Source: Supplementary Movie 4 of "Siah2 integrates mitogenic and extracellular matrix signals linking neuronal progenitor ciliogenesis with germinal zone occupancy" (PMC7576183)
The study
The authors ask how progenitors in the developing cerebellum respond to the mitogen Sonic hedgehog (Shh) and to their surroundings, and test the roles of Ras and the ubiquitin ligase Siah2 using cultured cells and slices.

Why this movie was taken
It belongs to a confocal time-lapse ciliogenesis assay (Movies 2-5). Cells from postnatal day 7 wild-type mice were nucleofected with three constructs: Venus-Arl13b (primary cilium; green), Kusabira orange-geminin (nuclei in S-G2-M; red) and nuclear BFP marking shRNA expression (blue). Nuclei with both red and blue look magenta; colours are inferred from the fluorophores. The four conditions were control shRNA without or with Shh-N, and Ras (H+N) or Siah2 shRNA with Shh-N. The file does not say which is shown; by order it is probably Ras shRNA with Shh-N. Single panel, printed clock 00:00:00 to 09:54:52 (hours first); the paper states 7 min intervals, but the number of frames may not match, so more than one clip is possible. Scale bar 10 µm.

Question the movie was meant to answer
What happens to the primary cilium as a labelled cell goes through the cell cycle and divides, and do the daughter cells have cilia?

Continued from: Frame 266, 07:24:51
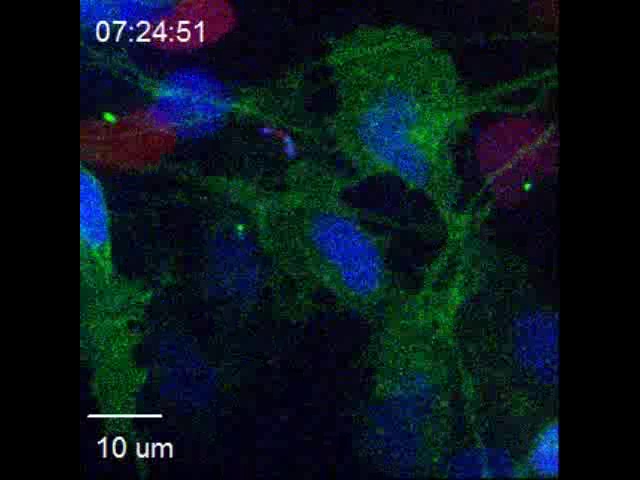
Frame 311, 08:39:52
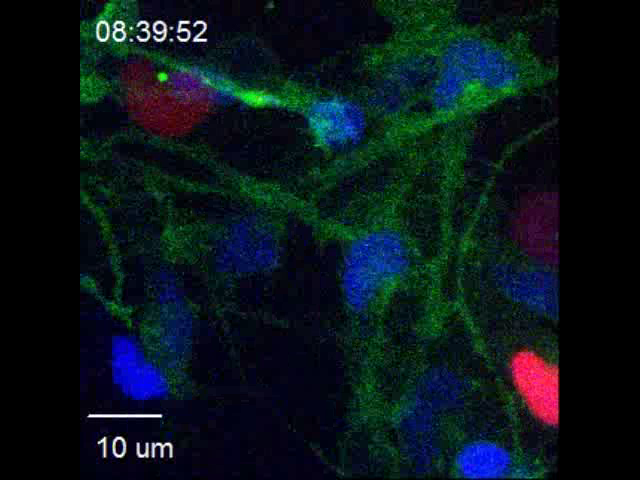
The first division's daughters now move apart, and neither shows a clear cilium about 400 minutes after furrowing. Their nuclei go from about 17 to 30 µm apart. The upper one stays constricted until 08:14:52, then advances about 8 µm within ten minutes and becomes kidney-shaped. Arl13b haze brightens in its notch, fitting a centrosome-Golgi pocket. Their broad sheets narrow into long processes while geminin stays at background, consistent with prolonged G1 or cell-cycle exit, perhaps toward a neuron.

The third division's dot-carrying daughter shows its Arl13b dot only intermittently before losing it. The dot is over the nucleus at 07:29:51, absent at 07:34:52, a faint streak nearly 2 µm long at the nuclear edge at 07:39:52, a faint dot at 07:44:52, and not visible afterwards. The brief streak could be a short cilium seen side-on, and focus may explain the gap, but nothing stable follows. In contrast, the geminin-positive cell near the upper processes stays ciliated.

A BFP-positive, geminin-negative nucleus travels roughly 19 µm, stalling around 08:00-08:15 beside an Arl13b-rich swelling before passing it. This resembles neuronal migration, although the swelling could belong to the nucleus behind. The edge cell's broad process collapses into thin branches.

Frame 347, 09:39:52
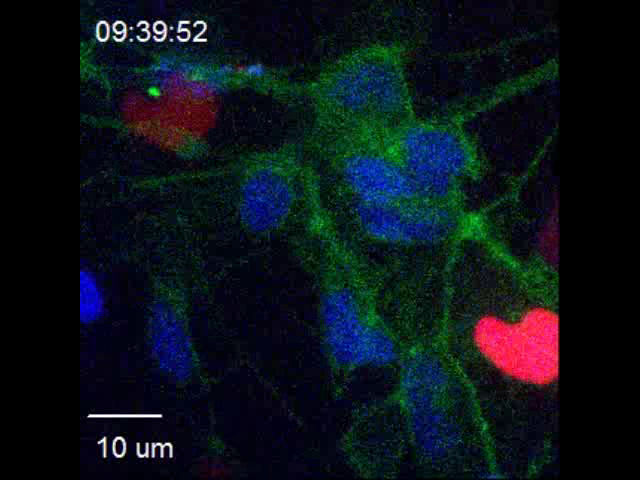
The first division's daughters keep moving without showing a clear cilium, about 460 minutes after furrowing. Their nuclei part from about 30 to 46 µm by 09:14:52, mainly as the lower one advances; the upper one then doubles back about 15 µm, leaving them some 27 µm apart. Geminin stays at background, consistent with prolonged G1 or cell-cycle exit. This back-and-forth suggests bipolar neurons switching their leading end, though their identity is unproven.

Other BFP-positive, geminin-negative nuclei also move in bursts. One travels about 20 µm in 30 minutes and stalls beside another that jumps roughly 8 µm, forming a cluster with the upper daughter. Probably adhesion and shared process tracks gather them; a small Arl13b focus among them cannot be assigned.

A geminin-positive cell without evident BFP keeps its cilium, alternating between dot and short rod as its nucleus indents nearby. The strongly geminin- and BFP-positive nucleus at the edge becomes heart-shaped but stays intact, without a visible cilium in this plane.

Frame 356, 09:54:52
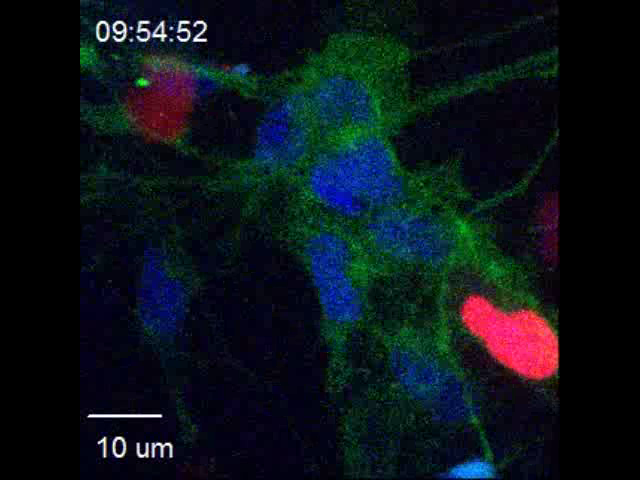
The cells without geminin keep gathering into the cluster, and the movie ends with no clear cilium on the first division's daughters, about 475 minutes after furrowing. The upper daughter is inside the cluster, where crowding makes it hard to follow; the lower one, elongated, advances roughly 7 µm toward it and straightens, fitting nucleokinesis. The third division's daughter that once carried the Arl13b dot also moves about 9 µm into the cluster, mostly in the last five minutes, with no dot visible. Two clustered nuclei come to overlap. The small Arl13b focus between them is lost by 09:49:52, leaving haze, so it was not demonstrably a stable cilium.

The geminin-positive cell without evident BFP remains ciliated while its nucleus narrows from about 13 to 9 µm. The edge nucleus unfolds from a heart into a bean, still intact.

Overall, cilia persist through S-G2, Arl13b survives mitosis as a spot that travels with one spindle pole, and it passes to one daughter, where it fades without clear, lasting regrowth. The geminin-negative daughters may be leaving the cycle: differentiating granule cells in the cerebellum shorten and then lose their cilia (PMC11320830). Attributing this to the knockdown requires comparison with the control conditions.

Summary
Granule neuron progenitors sense Shh through a primary cilium built on a centriole that the spindle also needs, so division interrupts the cilium. Three geminin- and BFP-positive progenitors stay ciliated through interphase (00:00:00, 03:09:53, 04:54:51), each cilium in or near a nuclear notch. They enter mitosis by 01:09:52, 03:14:52 and 05:39:52. Geminin spills into the cytoplasm, the cells round up, and Arl13b persists as a spot. Geminin falls as each reaches anaphase, by 01:54:52, 03:39:53 and 06:14:52, roughly 20 to 50 minutes later, consistent with APC/C activation. The first daughters spread, stay geminin-negative, elongate and move in bursts, with no clear lasting cilium up to 09:54:52, when crowding makes individual cells hard to follow. This suggests long G1 or cell-cycle exit, perhaps toward neurons. A ciliated cell without either marker at the start gains geminin from about 02:30 and keeps its cilium to the end, so ciliated cells can probably still enter S phase in this field.

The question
The movie answers this partly. Cilia persist through S-G2. In the first division the Arl13b spot stays about 2 µm across through mitosis and shrinks at furrowing (01:59:52); in the third, a 3 µm rod becomes a dot of about 1.3 µm at 05:34:52, just before envelope breakdown. In all three the spot sits at one pole or edge of the anaphase cell (01:54:52, 03:39:53, 06:14:52) and goes to one visible daughter. There it fades: by 02:24:52 in the first, by about 05:05 in the second, and after a brief streak at 07:39:52 in the third. No daughter shows clear, lasting cilium regrowth. Without a centriole or surface marker, and with focus changes, internalised remnants and very short cilia remain possible. In fixed P7 cerebellum, electron microscopy found no ciliary membrane on mitotic centrioles (PMC11320830), so retention may depend on culture or the reporter.

The companion movies help, with conditions inferred from file order and few divisions. With control shRNA and Shh-N, both daughters of one division carry 2-4 µm rods about two hours after furrowing, and their geminin rises again at roughly 4.5-5 hours. Without Shh-N, daughters show only dots that fade, and geminin stays low. The daughters here resemble the latter, as expected if the presumed Ras knockdown blocks the response to Shh, but more divisions are needed.

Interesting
1. Arl13b is diffuse in the first daughters' cytoplasm and membranes after division (03:09:53, 04:54:51), while neighbouring geminin-positive cells concentrate it in cilia. Similar haze fills daughters in the presumed control with Shh-N, which nevertheless have rods, so haze alone does not mean failed ciliogenesis. Confidence is high for the pattern and low for any cause. Photoconvert ciliary Arl13b before mitosis and stain for acetylated tubulin.

2. Interphase nuclei fold and turn around the cilium (00:00:00, 03:09:53). Centrosome-linked motors may pull on or push into the nucleus. Confidence is high for the association and low for the mechanism. Add a centrosome marker, then disrupt dynein, LINC complexes or microtubules.

3. The first daughters part to about 46 µm and come back, and the upper one, like the third division's dot-carrying daughter, joins a cluster of geminin-negative cells (by 09:54:52). They may switch to neuronal migration soon after a final division. Confidence is moderate for movement and low for fate. Track them longer with p27, NeuN and EdU, comparing all four conditions.

